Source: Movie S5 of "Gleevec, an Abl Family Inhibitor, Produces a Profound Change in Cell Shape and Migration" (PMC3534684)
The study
The authors culture NBT-II cells, a rat bladder carcinoma line, on collagen-coated substrates, where the cells migrate individually. They compare untreated cells with cells given Gleevec (imatinib), an inhibitor of Abl family kinases, and examine shape, migration, adhesion to the substrate and traction force.

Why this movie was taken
It is the untreated control for the imaging of cell-substrate contacts; no Gleevec is present. The cell is on collagen and is filmed live by interference reflection microscopy with a 100× oil objective. The image is greyscale and no fluorescent marker is shown: areas where the cell's underside lies very close to the substrate appear dark, and the authors read these as adhesions. Single panel, one frame every 5 s; the printed clock (min:s) runs from 00:00 to 05:00. No scale bar is visible in the frames supplied.

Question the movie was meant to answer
Where does an untreated cell make close contact with the substrate, what do those contacts look like, and how do they change over time?

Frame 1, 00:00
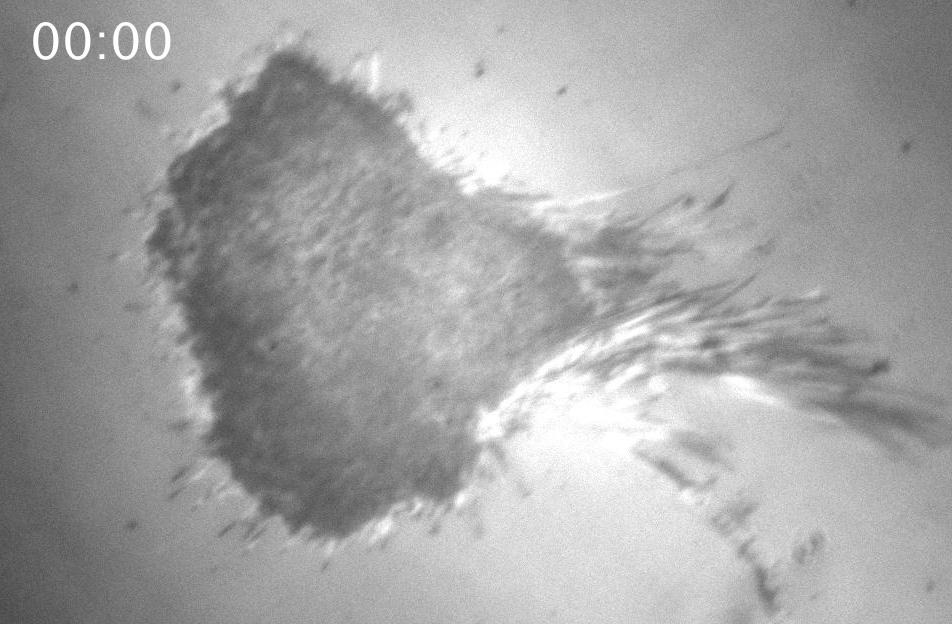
This NBT-II cell grips collagen through its underside, where integrins link the matrix to actin; in migrating cells generally, actin polymerisation pushes the front out, new adhesions hold it, and myosin pulls the body forward until the rear adhesions let go. Interference contrast reports how close the ventral membrane lies to the substrate, not which proteins are there, so the movie asks where an untreated cell, with Abl kinases uninhibited, makes close contact and how quickly those contacts turn over.

At the start the cell is well spread and strongly polarised. It holds its underside closest to the collagen in a broad, nearly continuous dark band behind its wide convex margin, while the membrane under the cell centre is paler and mottled, so probably less uniformly apposed. Short spikes cross the margin, and some end in small dark streaks outside it, which are probably filopodia or retraction fibres touching the collagen.

At the opposite, narrowing end the cell is drawn into long bundled strands with dark streaks, separated by bright strips where membrane probably stands further off the substrate. This looks like a tethered, tension-bearing rear, and the patches beyond it may be membrane left behind. The broad margin is therefore probably the front, but a single frame cannot show direction.

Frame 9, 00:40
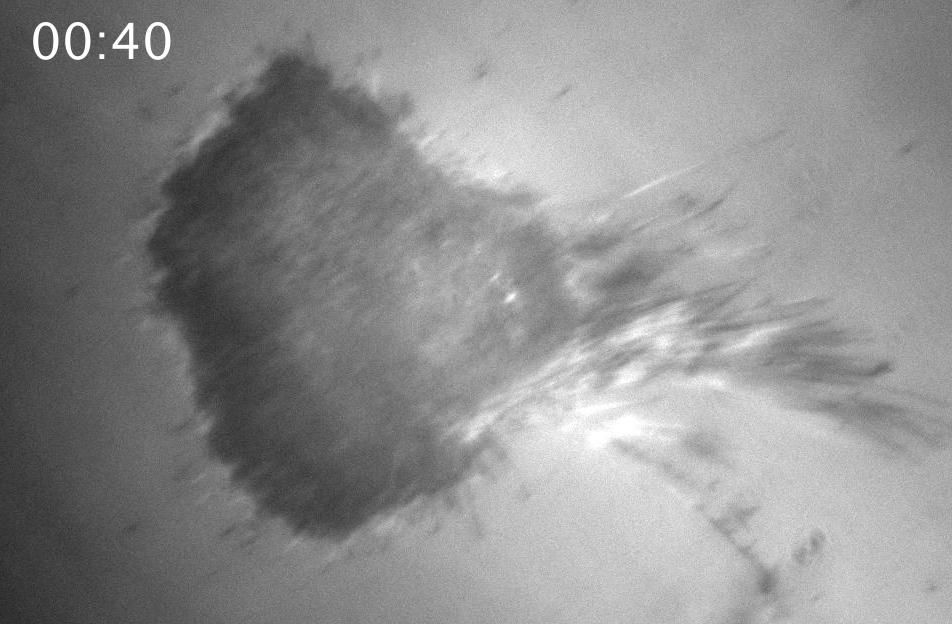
The cell is already creeping forward inside its outer anchors over these 40 s. The rear edge of its body and the middle of its broad margin both shift away from the tether by roughly 3% of the body's length, while the upper part of that margin holds. The lower flank beside the tether also begins to draw in. The outermost rear tips, including the dark hooked one, stay fixed on the collagen. This coordinated shift, with both ends of the body moving the same way, supports the broad margin as the front; myosin is probably pulling the body while the anchors hold.

Blur makes the exact advance of the margin uncertain by the end, but the shift of the body's rear edge is already visible by 00:25. Between the fixed tips and the body, the bright strips along the rear strands change in shape and intensity. The strands may be flexing or changing height under tension, but focus is also drifting. For the same reason, the smoother central underside and the apparent darkening of the front band cannot be taken as tighter adhesion.

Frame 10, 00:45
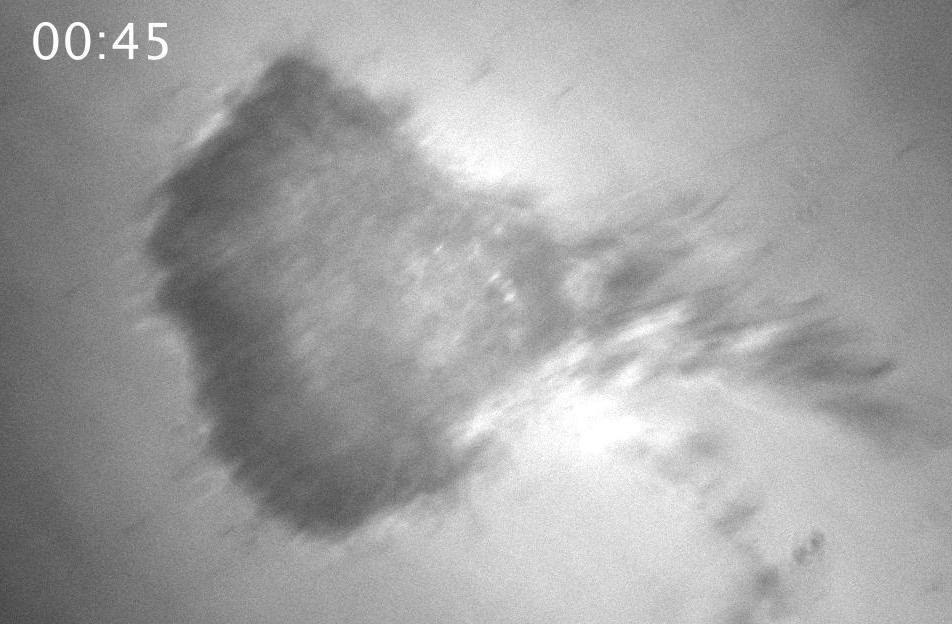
The cell keeps its hold on the collagen over these 5 s, with no resolvable advance or release. The broad margin keeps its outline, and the hooked rear tip and its neighbouring strands stay where they were, with no recoil, so the tethers are probably still carrying whatever tension the body applies.

The close-contact band looks paler and the cell centre brighter, but attached debris and the patches beyond the rear blur at the same moment. A focal shift therefore explains this better than the ventral membrane peeling away, and it supports the earlier caution about reading contact strength from intensity here.

The same applies to the thin straight fibre along the upper rear, whose bright line fades: its faint far end remains in place, so this is not evidence that it snapped. More bright specks show within the cell body toward the rear, possibly vesicles or other organelles just above the ventral membrane coming into focus.

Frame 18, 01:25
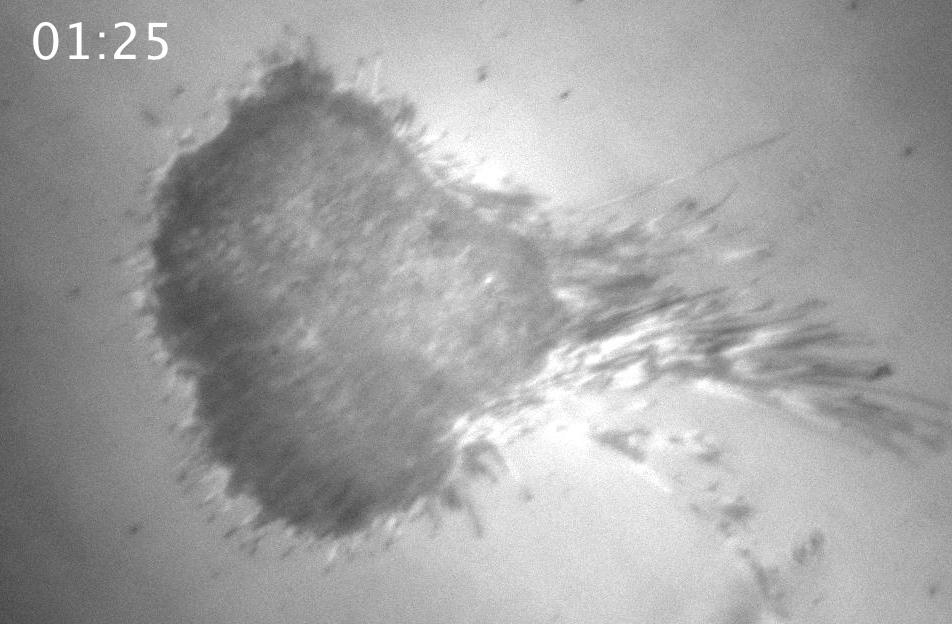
The cell keeps pulling its body forward while its rear tips stay anchored. The rounded rear edge of the body moves a further 3% or so of the body's length, and the middle of the broad margin advances by a similar or slightly larger amount, so the body is translocating slowly while its anchors hold. Specks inside the rear half of the body shift the same way, fitting organelles carried along just above the ventral membrane.

Beside the tether, the lower flank withdraws from the patches where it was attached. By 01:15 a bright gap separates the body from several dark feet that stay fixed on the collagen. They are probably adhesions on retraction fibres, or membrane left behind.

Focus recovers gradually, so most of the general sharpening is optical rather than new adhesion. The thin straight fibre along the upper rear reappears with its far end in place, confirming that it had not snapped. Behind the body, the tether resolves into many roughly parallel strands, so its load is probably shared among numerous small attachments.

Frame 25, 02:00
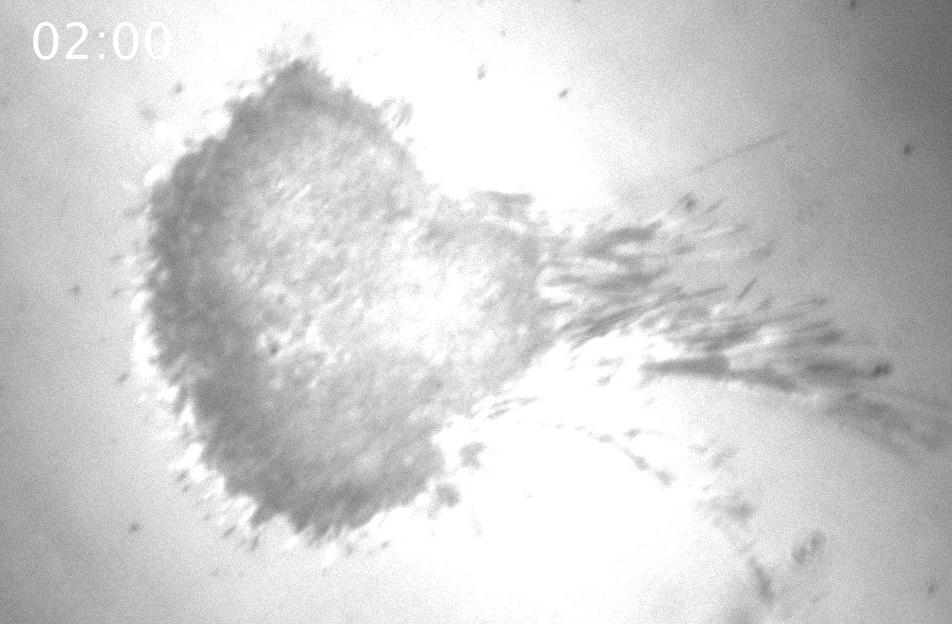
The cell continues its slow advance and remodels individual attachments while its main hold persists. The rear edge of the body moves forward by about another 3% of the body's length. The broad margin becomes smoother as its shallow notch fills, with an outward gain against fixed specks that is probably local protrusion with new close contact. Front and body thus keep moving the same way, supporting this margin as the front.

At the rear, one thin, slightly curved fibre in the upper group loses its tip between 01:30 and 01:35, and the tip does not return as focus recovers. It probably let go or shortened, while the longer straight fibre beside it and the hooked tip stay anchored. Losing one fibre without a wider recoil supports the idea of a shared load.

Along the lower edge of the tether, a strip that was bright becomes a dark band that persists in the sharp views from 01:50. Membrane there may have settled closer to the collagen as the strands shifted, although a slightly different focal plane could contribute. The abrupt brightening at 02:00 also affects bare collagen, so it is not loss of adhesion.

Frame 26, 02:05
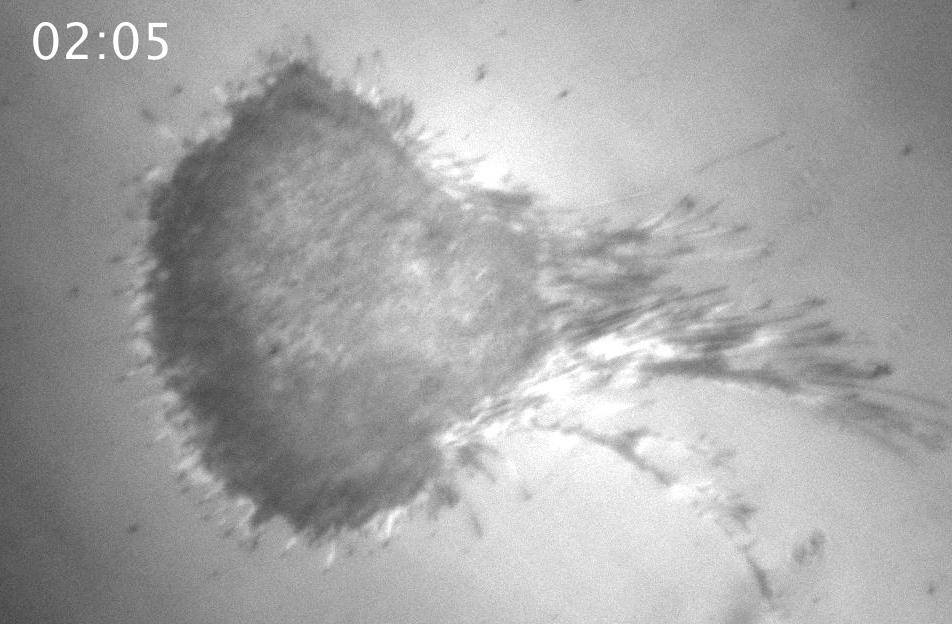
The cell holds at both ends over these 5 s. The hooked rear tip stays where it was and the broad margin shows no clear step. As illumination recovers, the close-contact band darkens together with the bare collagen, confirming that the 02:00 paling was optical, with no loss of grip.

The strip along the lower edge of the tether is again a dark band. Its persistence through the disturbance strengthens the case that membrane has settled close to the collagen there.

One short, steep streak among the rear strands is gone, while the neighbouring tips remain. It may be a fibre that detached, but its odd angle means it could equally be a passing particle, so I would not count it as adhesion turnover.

Below the tether, the patches line up with a thin forked strand running from the cell's lower flank. They are therefore probably part of a retraction-fibre trail, perhaps still tethered to the cell. That fits the withdrawal of this flank seen over the first 85 s, although no further step is clear in these 5 s.

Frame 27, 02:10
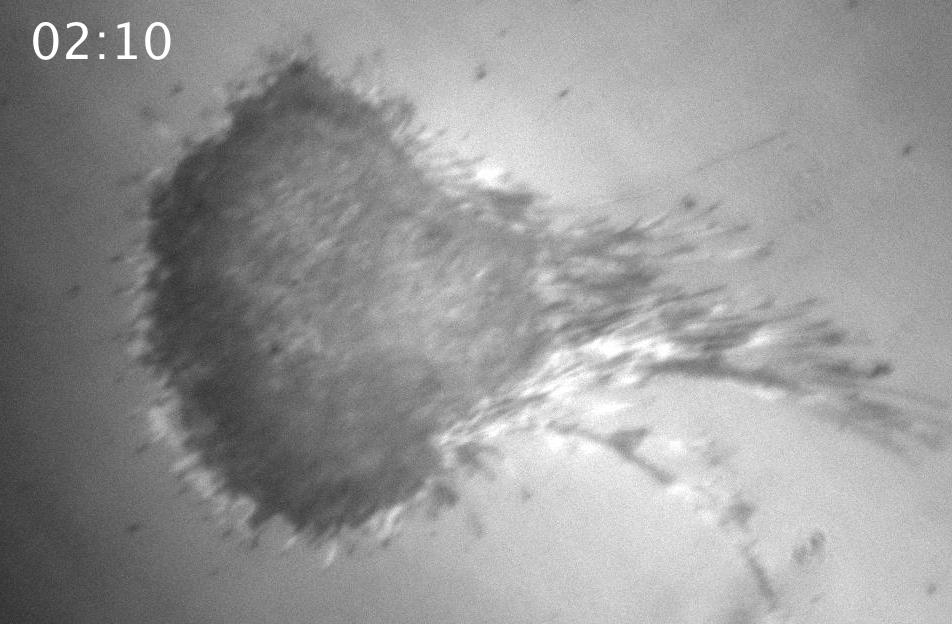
The cell extends the middle of its broad margin a little farther, by roughly 1–2% of the body's length in 5 s, continuing the gain seen over the previous half minute. The upper margin holds, so protrusion is becoming concentrated at one place. At the other end the hooked rear tip stays fixed and the long straight fibre still reaches its far end, so there is no rear release.

The dark band along the lower edge of the tether persists, so membrane there probably remains close to the collagen. Beyond it, the fan of finest rear strands fades at its outer ends, but without shortening or recoil; a small focus change explains this better than detachment.

In the trail below, the fork fills into a dark triangle and a patch farther along becomes more compact. Membrane could be settling between the fork's arms, but isolated patches nearby alter at the same time, so this is probably focal too. The trail keeps its position, consistent with remnants or fibres anchored to collagen.

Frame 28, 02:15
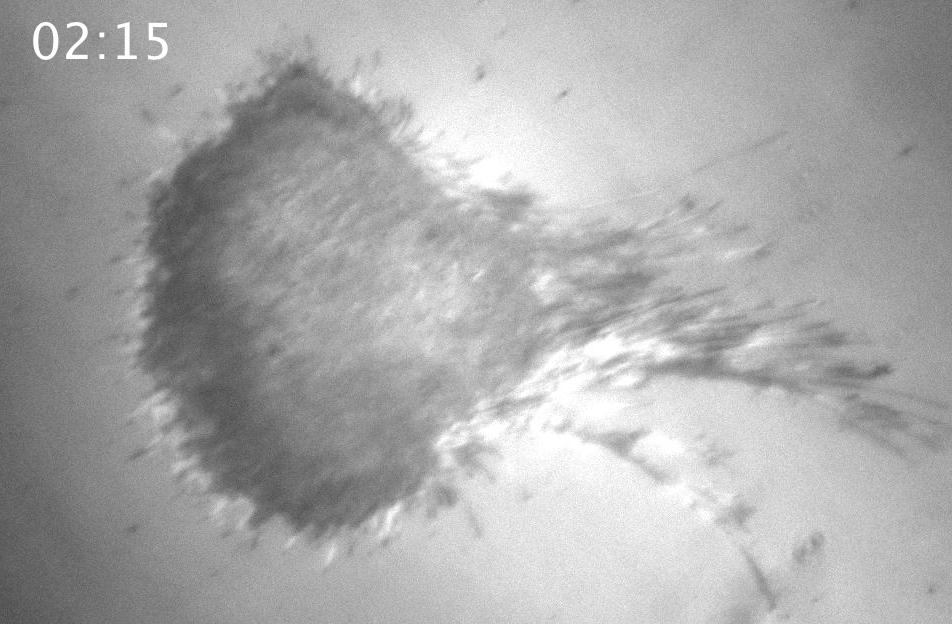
The cell pushes out the middle of its broad margin again, so that in these 5 s the close-contact band forms a blunt corner there, while the margin above it hardly moves. This is probably the start of a local lobe, driven by actin polymerisation at one part of the front. At the rear the hooked tip stays fixed, and the fine strands at the far end of the tether sharpen along their former paths. Their fading at 02:10 was therefore focal, and these attachments survived.

The close-contact band along the tether's lower edge persists, but its outer part now looks thinner and less even, with tiny spurs along its free side. Membrane there is probably held close to the collagen by a thin strand with small side attachments. Some of the earlier band's solid width was probably blur, so I would not read the narrowing as peeling.

In the trail below, the fork's dark triangle pales slightly while the strip beside it brightens, but its arms and the patches beyond stay put. That weakens the idea of membrane settling between the arms and fits remnants or fibres still fixed to collagen.

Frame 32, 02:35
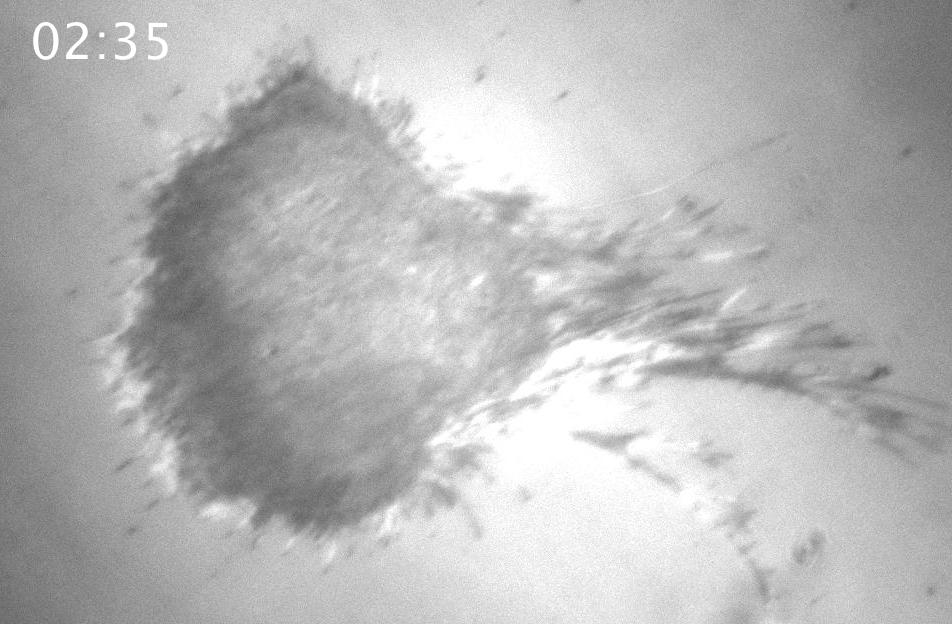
The cell now protrudes faster from the middle and lower part of its broad margin, while the upper part of that margin barely moves. The edge moves outward against fixed specks on the collagen, and most clearly in the last frame a spiky bright fringe lies beyond the dark band. Actin polymerisation is probably pushing out thin membrane that still stands slightly off the collagen. The dark band also moves outward behind it, consistent with close contact following protrusion. This strengthens the case for this margin as the front.

The rear has not let go: the hooked tip and the long straight fibre's far end stay put, and the rear edge of the body, which had crept forward over the first two minutes, is now nearly still. Over this interval the cell is therefore mainly stretching at the front. Among the lower rear strands, dark contact condenses into a compact patch, so attachments are rearranging within the tether.

A short, steep bright streak emerges among the rear strands from about 02:25. It resembles the one lost at 02:05, so that streak may have been a raised fibre moving in and out of view. The trail's link to the cell looks fainter, but the glare there prevents calling it detached.

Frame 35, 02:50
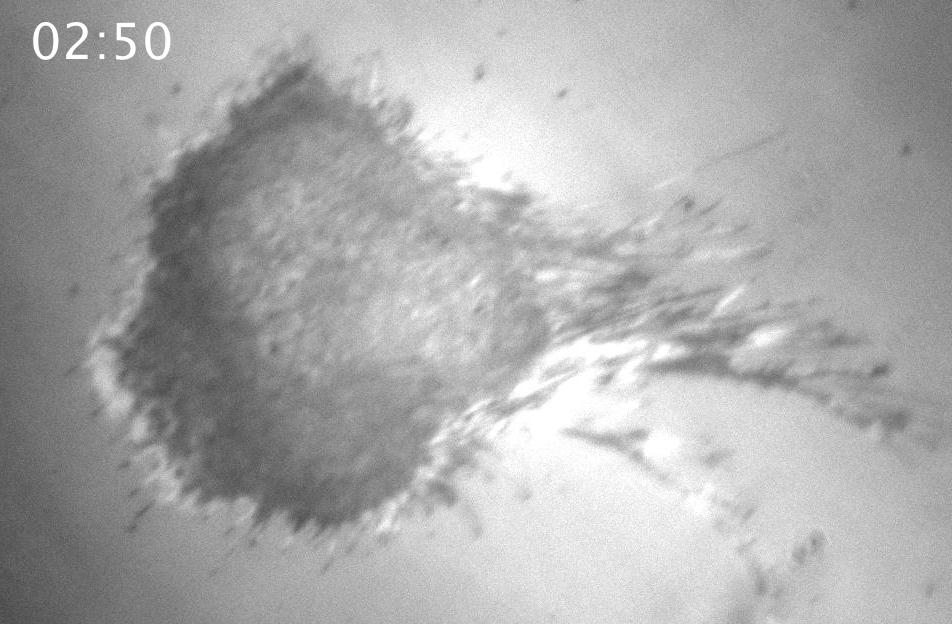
The cell keeps extending its front, now mainly from one spot. The middle of the broad margin bulges into a rounded lobe, advancing step by step past fixed specks on the collagen, while the margin just above it stays nearly still. The spiky fringe there merges into a smoother bright lip, probably a thin lamellipodial sheet whose actin network is filling in between the spikes, with its membrane still slightly off the collagen. The close-contact band moves out beneath the inner part of the lip, again fitting protrusion first and close apposition within seconds.

Farther down the margin, a dark radial streak appears between a pre-existing speck and the cell, and it persists through the blur at 02:45. A filopodium has probably settled onto the collagen there, though its tip may have been attached already.

The rear still holds: the hooked tip and the straight fibre's far end do not shift. The fading of the finest strands and trail is probably focal. The cell is still extending locally without resolvable rear release.

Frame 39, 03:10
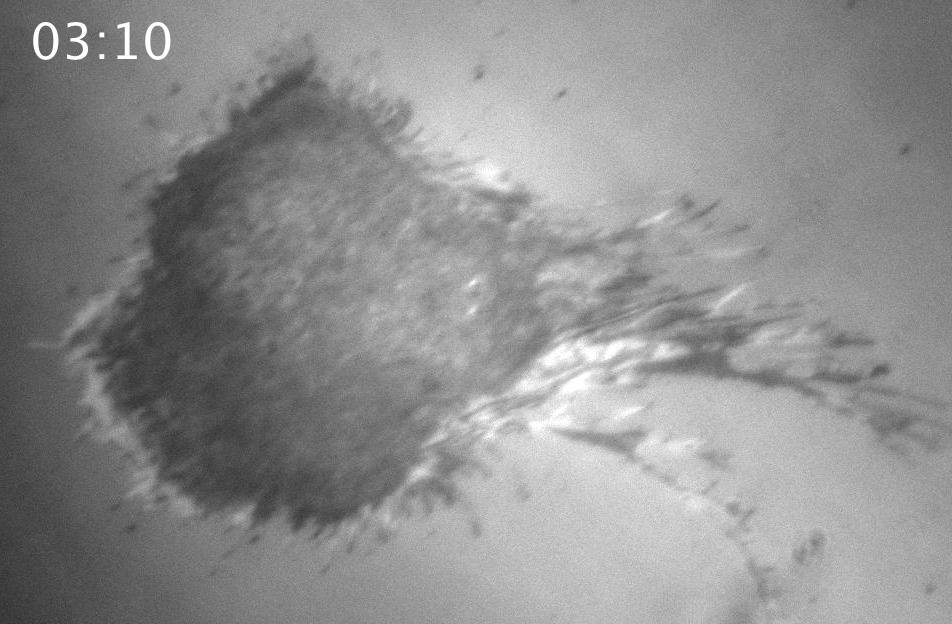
The cell keeps pushing its front out at one spot while it gives up a single rear attachment. The lobe on the broad margin advances from a rounded bulge into a pointed corner, most clearly by 03:00, and draws level with a fixed speck on the collagen. Its smooth lip breaks into radial ridges, and from 03:05 a thin, straight process extends from the tip. This is probably a filopodium of bundled actin growing out of the lamellipodial network. The close-contact band follows underneath as dark fingers between the ridges, so apposition probably spreads along many small radial contacts. Lower down, the dark streak seen at 02:50 has gone, leaving its speck, so that contact was short-lived.

At the rear, the long straight fibre loses its far end between 02:50 and 02:55, and its bright remnant shortens toward the neighbouring strands. Because it stays absent as those strands sharpen, it probably detached and recoiled under tension. The hooked tip and main tether hold, again fitting a shared load.

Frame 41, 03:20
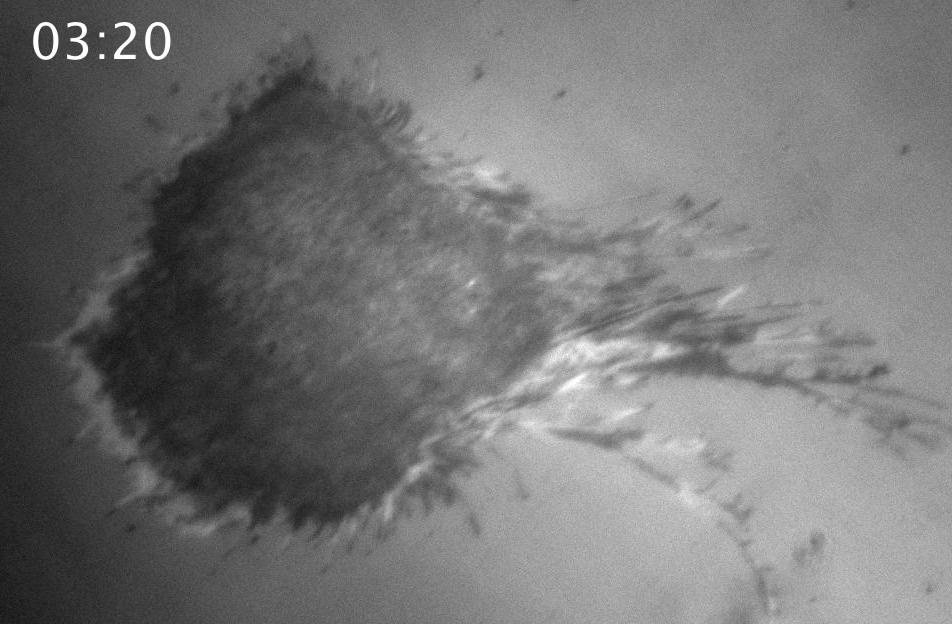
The cell keeps advancing its front lobe, and close contact is catching up with the protrusion. The lobe's tip creeps slightly farther out and keeps its thin process, so the probable filopodium has lasted at least 15 s. Behind it, the dark band moves into the pointed corner as a wedge, reaching almost to the base of the process. Overall dimming at 03:20 deepens that band, but it cannot move its edge, so the ventral membrane has probably settled closer to the collagen there.

Farther down the broad margin, the spiky fringe broadens into a smoother bright lip, most evident at 03:20. Branched actin is probably filling in between spikes, as it seemed to do earlier at the lobe, so protrusion is no longer confined to one spot.

The rear does not follow: the hooked tip and main tether hold. The short remnant of the detached straight fibre loses its bright contrast without the neighbouring tips moving, perhaps as it settles among them. The lower trail stays in place, continuous and beaded as focus sharpens, consistent with an anchored retraction fibre.

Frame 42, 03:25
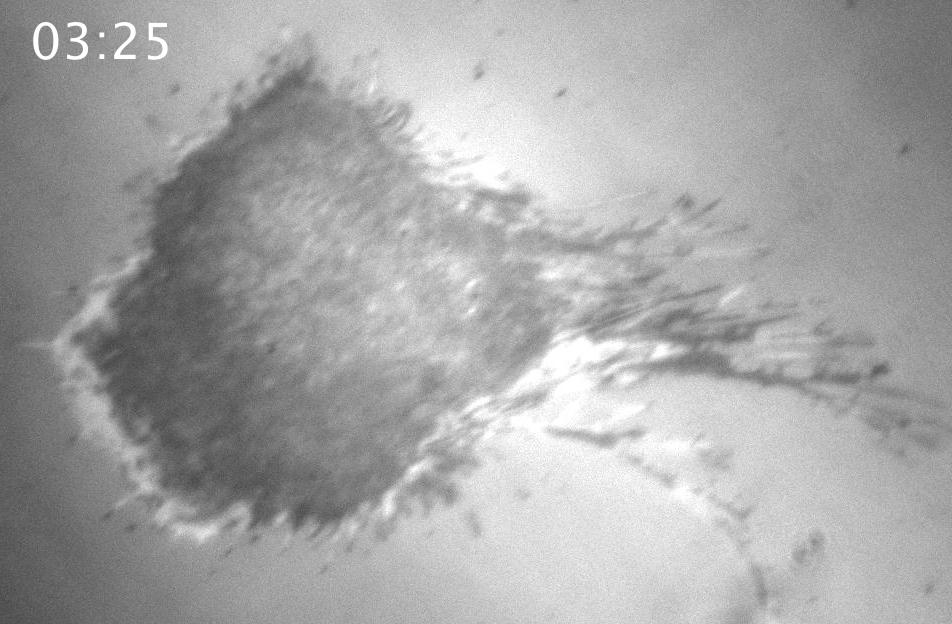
The cell holds both its new front and its rear anchorage over these 5 s, with no resolvable advance or release. The front lobe's tip stays level with the same fixed specks and keeps its thin process, so the probable filopodium persists. The smoother lip farther down the margin also remains, which suggests a sustained lamellipodial sheet rather than a brief ruffle.

The dark wedge inside the lobe pales and looks less sharply defined near the tip, but bare collagen brightens too and fine detail softens. This is therefore not evidence of the membrane lifting, although it makes the exact reach of close contact reported at 03:20 less certain.

At the rear, the hooked tip and main strands hold position without recoil. The short bright streak also stays fixed among them, favouring a raised fibre over a drifting particle. One very fine strand and the lower trail look more broken, but their remaining segments do not shift, so this is probably lost contrast, not detachment.

